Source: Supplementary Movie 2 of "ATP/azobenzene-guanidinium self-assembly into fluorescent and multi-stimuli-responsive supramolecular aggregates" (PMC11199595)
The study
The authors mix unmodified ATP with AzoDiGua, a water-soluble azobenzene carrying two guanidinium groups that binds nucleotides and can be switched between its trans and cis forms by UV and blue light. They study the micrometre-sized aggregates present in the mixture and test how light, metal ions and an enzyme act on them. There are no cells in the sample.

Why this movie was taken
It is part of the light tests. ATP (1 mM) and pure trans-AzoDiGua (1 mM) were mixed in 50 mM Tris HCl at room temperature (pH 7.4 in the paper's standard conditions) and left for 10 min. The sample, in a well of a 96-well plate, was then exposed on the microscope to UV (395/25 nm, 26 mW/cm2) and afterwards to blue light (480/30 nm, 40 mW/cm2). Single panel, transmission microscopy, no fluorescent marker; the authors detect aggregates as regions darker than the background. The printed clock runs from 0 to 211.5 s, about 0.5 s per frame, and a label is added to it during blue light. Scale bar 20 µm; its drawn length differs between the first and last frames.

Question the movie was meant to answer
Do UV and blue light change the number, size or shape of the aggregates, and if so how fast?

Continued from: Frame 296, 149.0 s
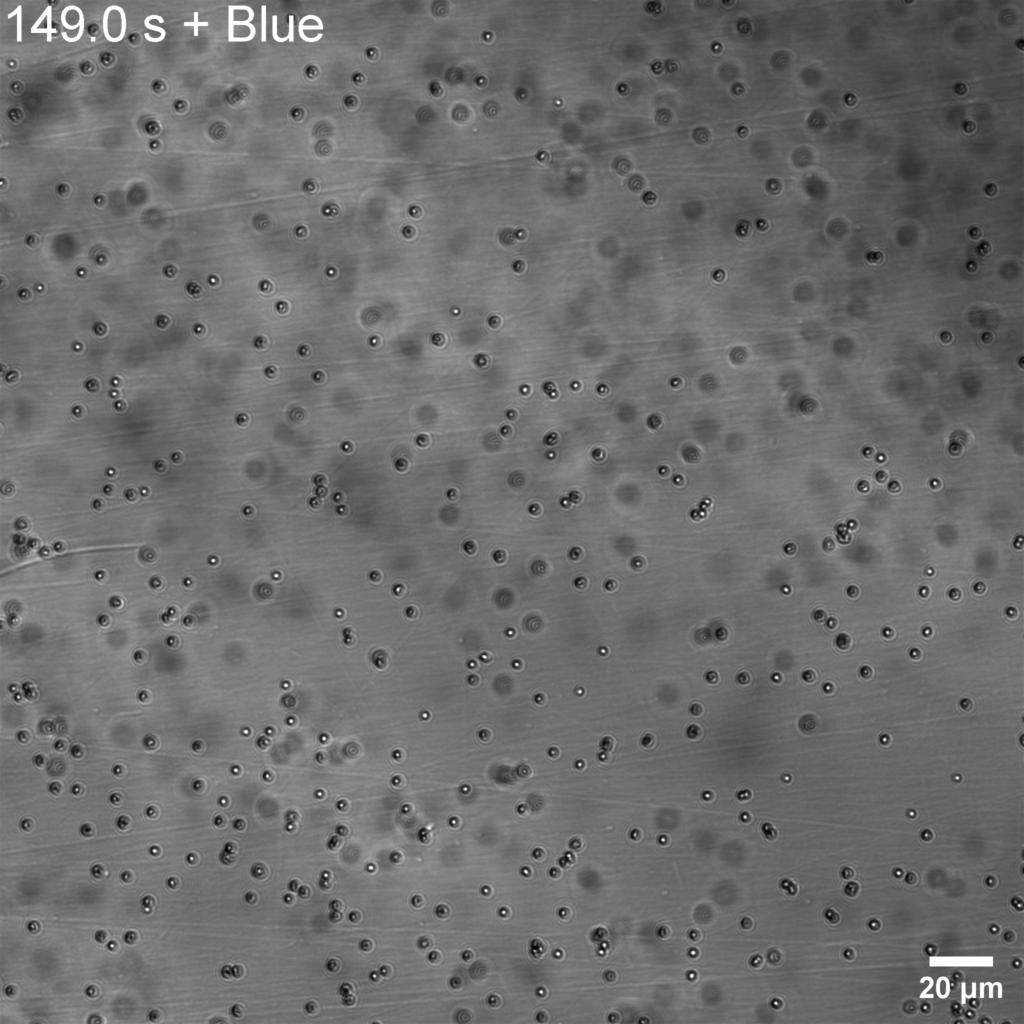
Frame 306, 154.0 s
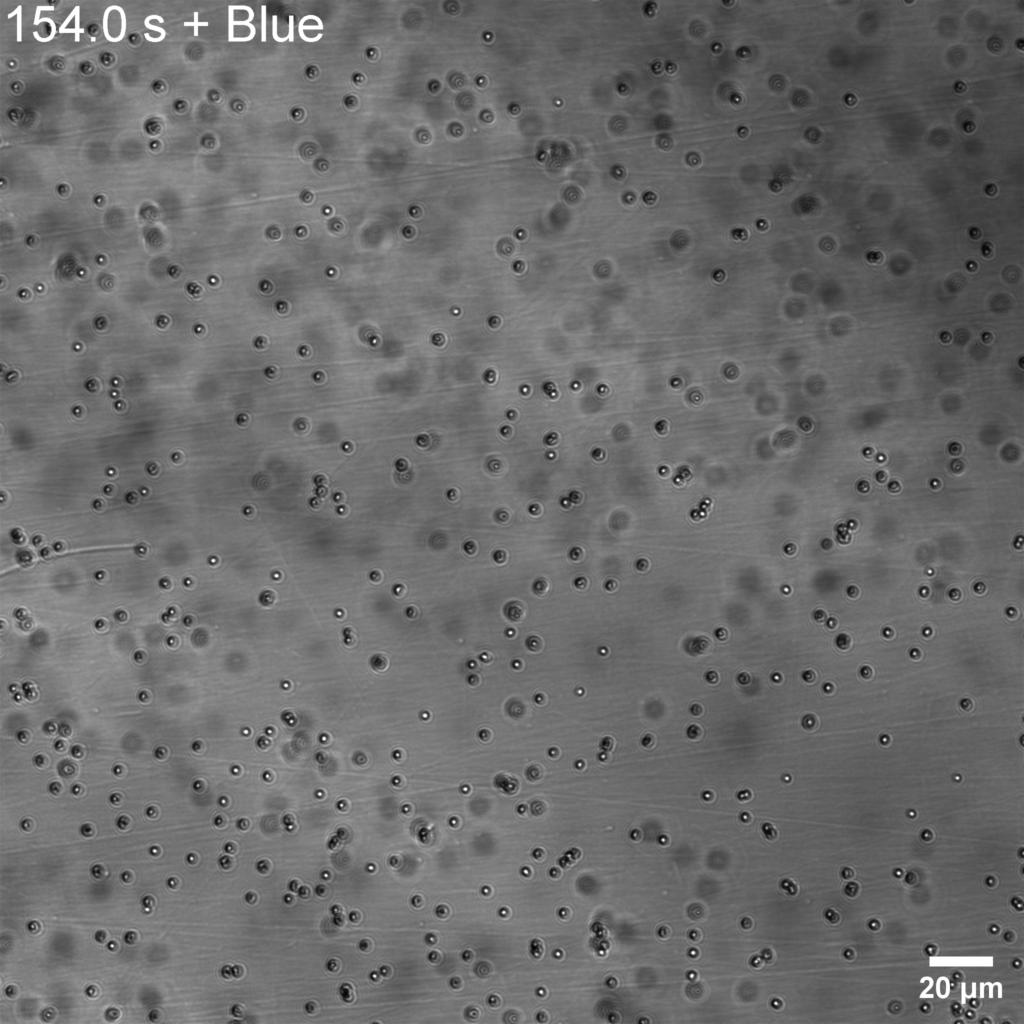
The re-formed ATP-AzoDiGua bodies keep settling and adhering, and their motion over these 5 s shows that arrival depends on depth. To the right of centre, a blurred body drifts about 6-7 µm as it sharpens and stops against a landed one, making a tight pair beside a third. Lower left, another descends onto a landed body to form a pair.

Other encounters end without sticking. At the right, a blurred body passes over a sharp one and moves about 5 µm beyond it. In the upper right, an overlapping pair separates to roughly 8 µm, with the sharper member travelling less than the blurred one. Flow slows close to a wall, so bodies near the bottom probably move less and have longer to make contacts.

Only a few bodies in the lower left still drift against the general direction over these 5 s, so slow convection remains a guess. The older row and clump keep their outlines, without visible fusion or growth.

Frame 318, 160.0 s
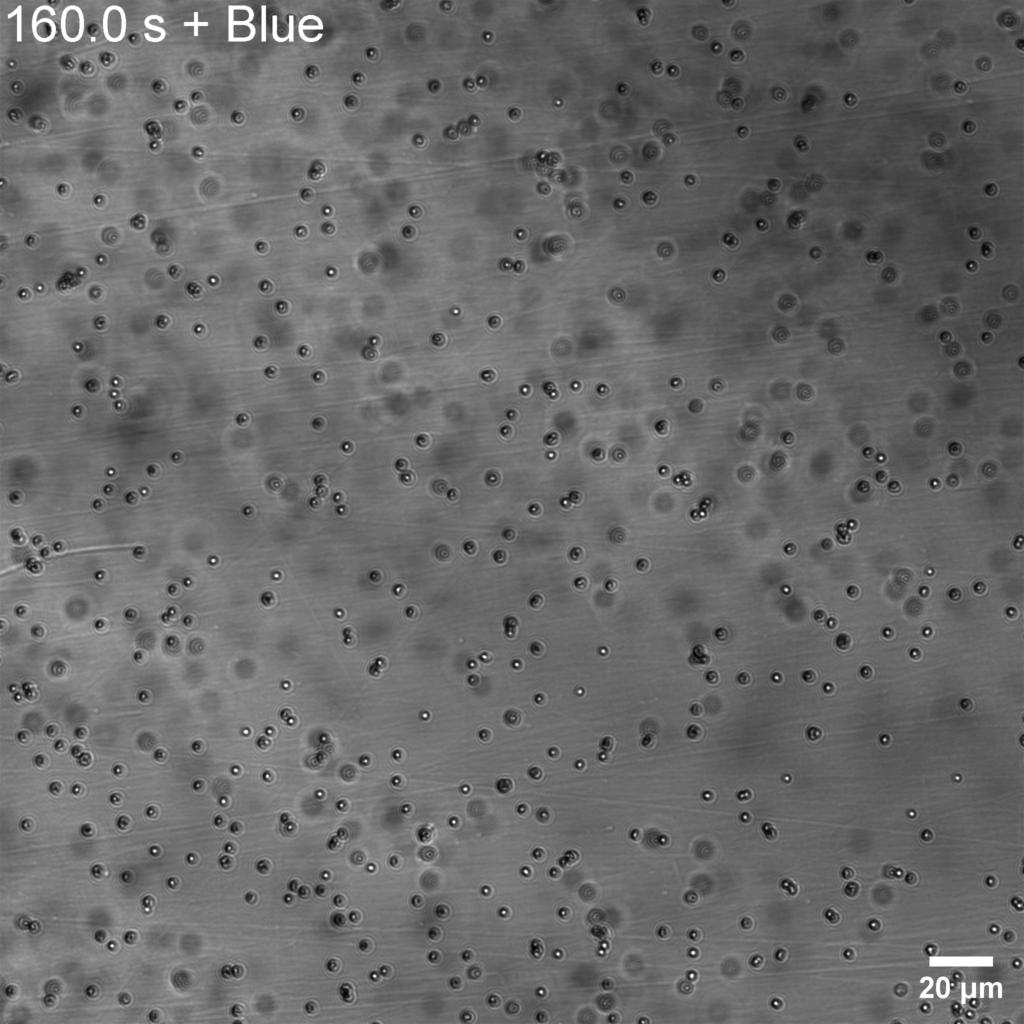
The re-formed ATP-AzoDiGua bodies keep settling and adhering, and some now seem to reach the well bottom as groups rather than one by one. Near the left edge, an unusually large, dark blur shifts about 4 µm and sharpens into a compact clump of several units. Its members could have stuck together in suspension, or merely overlapped at different depths until landing. At upper centre, a similar blurred group partly resolves beside a landed body.

Individual arrivals also still build clusters. Three bodies left of that group converge into a short row, and a blurred one below it drifts about 6 µm to pair with a landed neighbour. Two nearby blurred bodies drift with sideways components in opposite directions, so the carrying flow probably varies with place or depth.

The older clump of about four keeps its outline, and units stay distinct without visible fusion. Blurs remain plentiful at the upper right, so settling is unfinished there.

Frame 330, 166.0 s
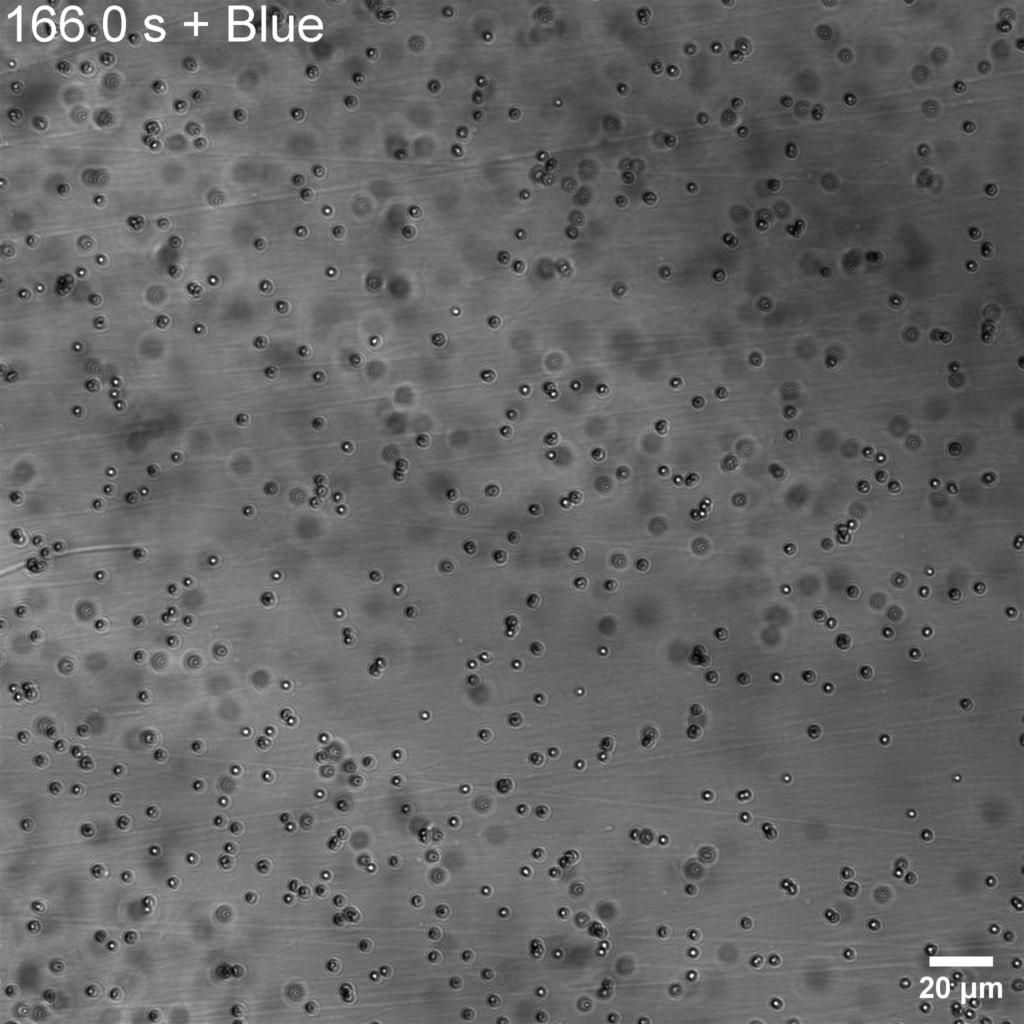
The re-formed ATP-AzoDiGua bodies keep settling, but these 6 s show that coming close often does not lead to sticking. One correction: the short row at upper centre, which I counted as cluster building at 160 s, opens up within seconds as its members drift on separately, two ending about 6 µm apart. They had probably only overlapped or passed close by while still mobile.

Likewise, left of centre a blurred body approaches a landed one, appears to overlap it, then sharpens about 6 µm beyond. It probably passed above without touching. Adhesion therefore probably needs real contact at the same depth, and gradual capture is less efficient than my earlier examples implied.

By contrast, the dark clump near the left edge stays compact after landing, despite a small shift, which favours true adhesion between its units. The older clumps also hold their outlines without fusion or clear growth, and many blurs remain, so supply continues.

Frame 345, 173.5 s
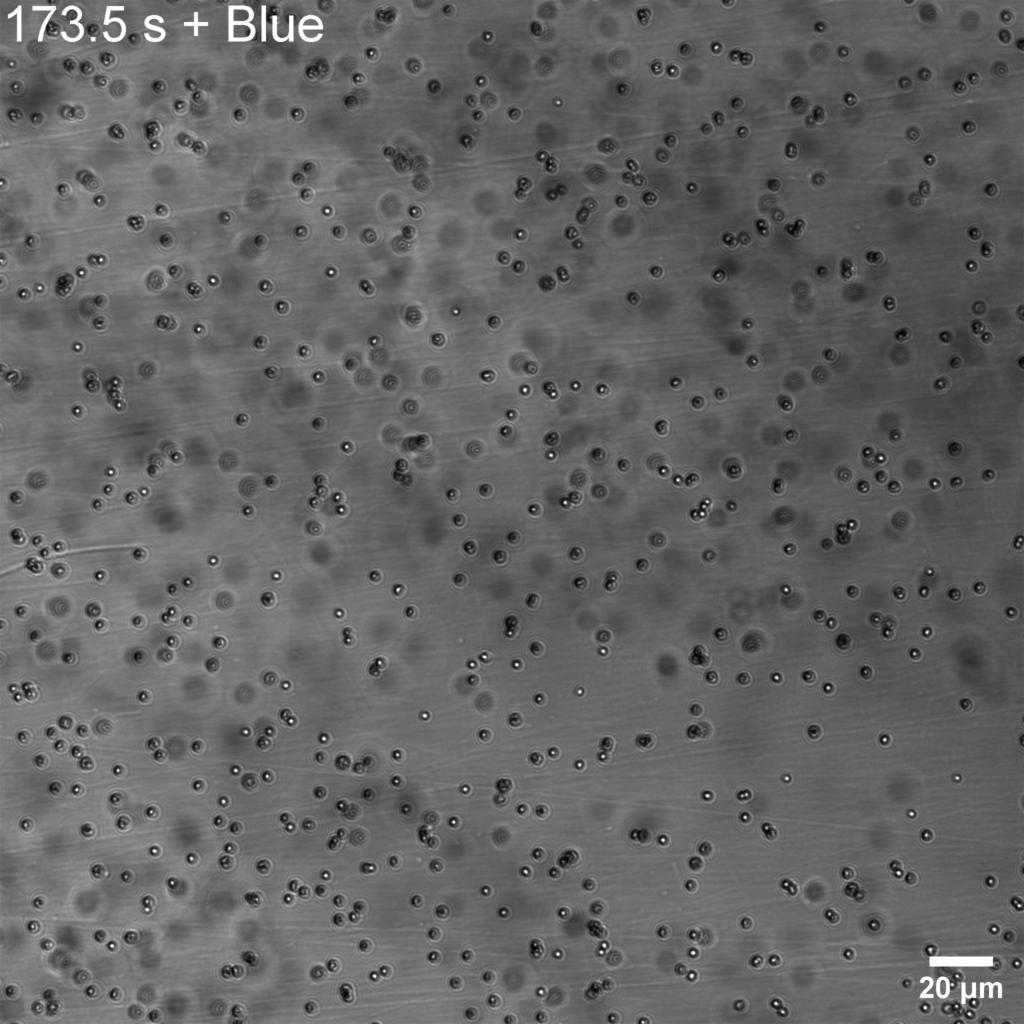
The re-formed ATP-AzoDiGua bodies keep settling, and their motion again slows as they approach the well bottom. In the upper right, a ringed body travels about 6 µm in the first 2.5 s while sharpening, then only about 2 µm over the next 5 s. This fits slower flow and greater drag near a wall, although brief early contacts with the surface could also brake it. Two already sharp bodies near the upper centre still shift 3-4 µm in roughly opposite directions, so sharp bodies are not all fixed, and no single stream carries them.

Further right, a large blurred group sharpens into a tight pair, so some material probably sticks together before landing. Lower right, two blurred bodies settle beside a landed one and make a group of three. A few wide blurs remain there too, so supply to this sparse region has not ended. Older clumps keep their outlines, without visible fusion or clear growth.

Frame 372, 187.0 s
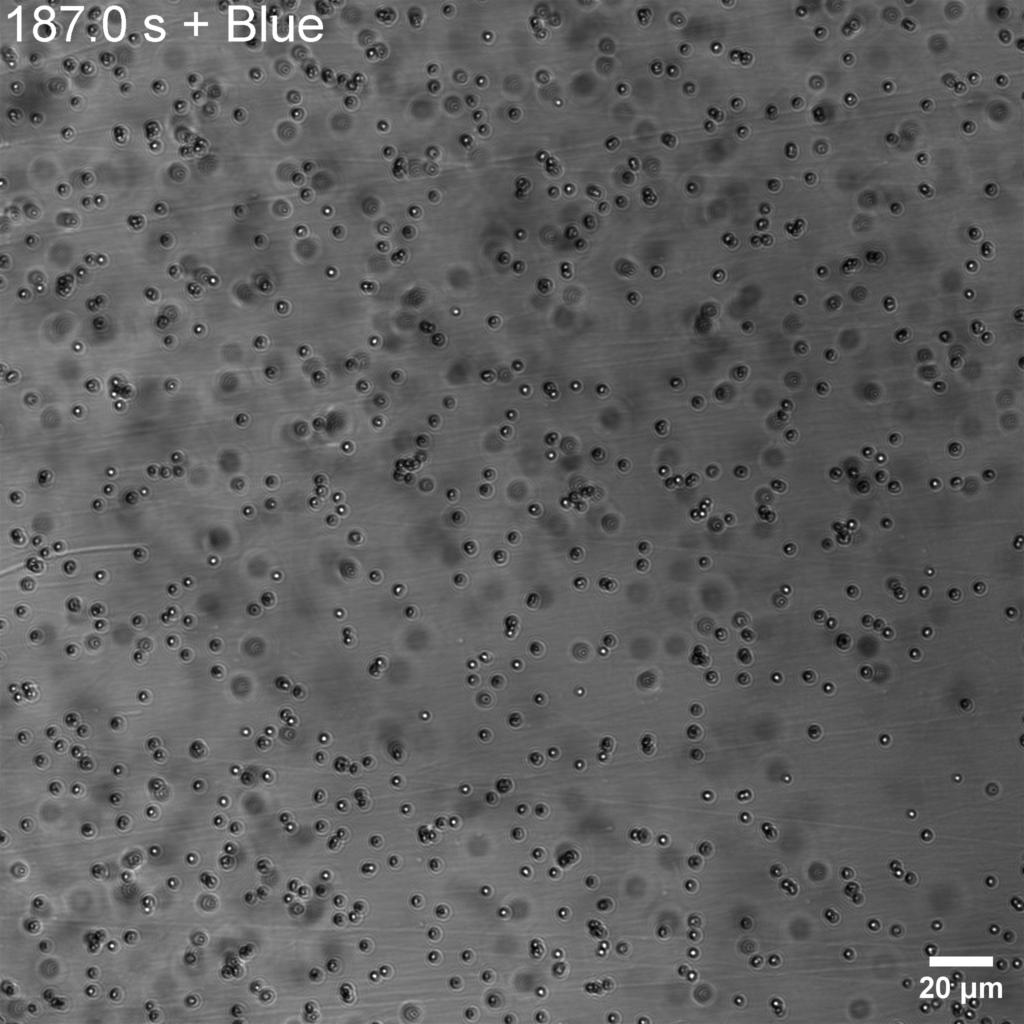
The re-formed ATP-AzoDiGua bodies keep settling, and several clusters have now gained members. Left of centre, a touching pair becomes a compact group of about five, and just right of centre bodies gather into a short string of four or five. At the lower left, two neighbouring groups thicken. In one encounter there, a ringed body drifts about 6 µm, sharpens beside a landed one and stays for the remaining few seconds, so it has probably stuck. Some of the newest groups may still be overlaps that open again.

As landed bodies crowd the bottom, each arrival is more likely to meet one, so clustering should gradually become easier. At about 0.5 µm/s, my rough settling estimate, bodies landing now could have formed some 60 µm up, so a deep suspension could sustain this rain. Blurs remain plentiful, but the lower right still receives few. Older clumps keep distinct units without clear fusion or growth, and none yet matches the large original branched clusters.

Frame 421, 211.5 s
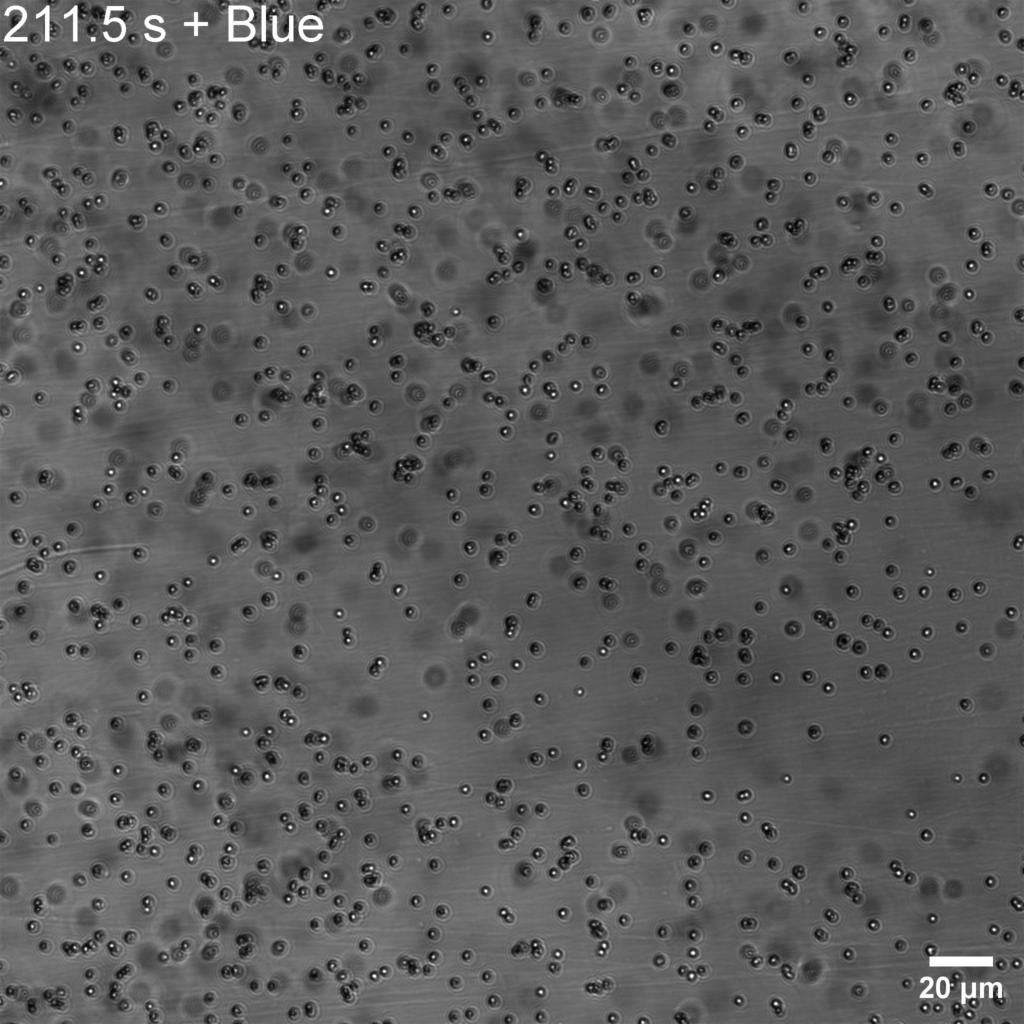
The re-formed ATP-AzoDiGua bodies have now built chains and branched clumps, some roughly 10-15 µm across, which begin to resemble the original architecture. Sharp bodies increase by about a third over these 24.5 s. Left of centre, a blurred group drifts about 11 µm while sharpening, lands by about 199.5 s as a clump of four or five, and then holds for 12 s. This supports some sticking before landing, although units could have overlapped until they touched down. A group loosening right of centre also gains members.

Units stay distinct, with no visible fusion or clear growth in landed bodies, so the rebuilt phase again looks solid, gel-like or very viscous. Blurs persist and the lower right remains the sparsest part, so settling is unfinished.

Overall, UV dissolved the assembly within about a minute, and blue light renewed it within seconds, while clustering took minutes. Reversible trans-cis switching probably controls assembly, with transport setting the slower clustering. The area darkened by aggregates is back to roughly 55-60% of its pre-UV value and still rising, but suspended bodies are poorly counted, so the frames cannot show whether all the original material has returned.

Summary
ATP and trans-AzoDiGua assemble into micrometre-sized bodies, probably through guanidinium-phosphate salt bridges and stacking of flat azobenzenes. At 0 s most bodies adhere in chains and branched clusters. UV, labelled from 3 s, probably bends AzoDiGua to cis and weakens stacking. The units then erode where they lie: half of the darkened area is gone by about 16-17 s and 90% by about 35 s, and by 52-55 s almost nothing remains. They shrink without visibly fusing.

Under blue light (label from 62 s), trans-AzoDiGua probably re-forms and supersaturates the solution. Faint bodies appear at 62.5 s, and roughly two hundred are visible by 65.5 s, at many depths and away from the old cluster sites. Over the next two and a half minutes they drift, sink and stick. At 75.5 s most are blurred and suspended; by 154 s many rest sharply on the bottom. By 211.5 s some form chains and clumps of 10-15 µm. Chemistry therefore probably sets when bodies form, while settling and flow set the slower clustering. DNA droplets made with another cationic azobenzene behave similarly: they dissolve under UV in seconds and reassemble under blue light (PMC10169843).

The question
Yes for number, clearly: UV removes nearly all aggregates in about 50 s (0, 42 and 61.5 s), and blue light renews them within seconds (62.5, 65.5 and 75.5 s).

Size and shape are answered partly. UV shrinks units and thins clusters. Blue light yields mostly rounded bodies of about 3 µm by the later bar, which cluster later (154 and 211.5 s). Measured on the unchanged image, they are about as wide as the original single units, and once landed they widen by only about 5%. Defocus hides their early growth, and the changed scale bar makes sizes uncertain by about 30%.

The later rise in sharp bodies mainly reports settling, so the full recovery time is not measured; at 211.5 s the darkened area is roughly 55-60% of its pre-UV value and still rising. Specks vanish between 61.5 and 62 s, and the field position and image grain jump there, suggesting a recording gap that could affect the onset time. Supplementary Movie 1 serves as a control for UV: the same mixture, followed from 30 to 958 s after mixing, keeps gaining aggregates and never dissolves. No control shows the UV-treated sample without blue light, and isomer fractions are not measured.

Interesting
1. Touching bodies adhere but never visibly fuse, before UV or after blue light. Contact does not always hold, since some close pairs draw apart while still mobile. The material could be solid, gel-like or very viscous, or liquid with a surface that resists fusion. I am fairly confident of the observation, not of the cause. Photobleaching recovery with a fluorescent ATP analogue, or pressing bodies together with optical tweezers, would test it.

2. Bodies reborn under blue light are mostly rounded and single, whereas the original population included short rods and was heavily clustered. Youth explains part of this: in Supplementary Movie 1 clusters also thicken over many minutes. But elongated bodies and short chains are already present there 2-3 minutes after mixing, so rapid, light-triggered nucleation may also give a different form. Focus and density differ between the movies, so I am only moderately sure. Imaging both preparations at matched ages and focus, with electron microscopy or X-ray scattering, would separate these.

3. Transport shifts during the rebuilding. At 102-124.5 s the lower half holds more landed bodies than the upper half; later the lower right falls behind and ends sparsest. Suspended bodies first drift mostly toward the left edge at about 1 µm/s, but from about 149-160 s those in the lower left move the opposite way while most at the right do not. Slow convection fits this best, though uneven illumination could contribute. Mapping the light, adding tracer beads and taking depth stacks in a sealed thin chamber would decide.

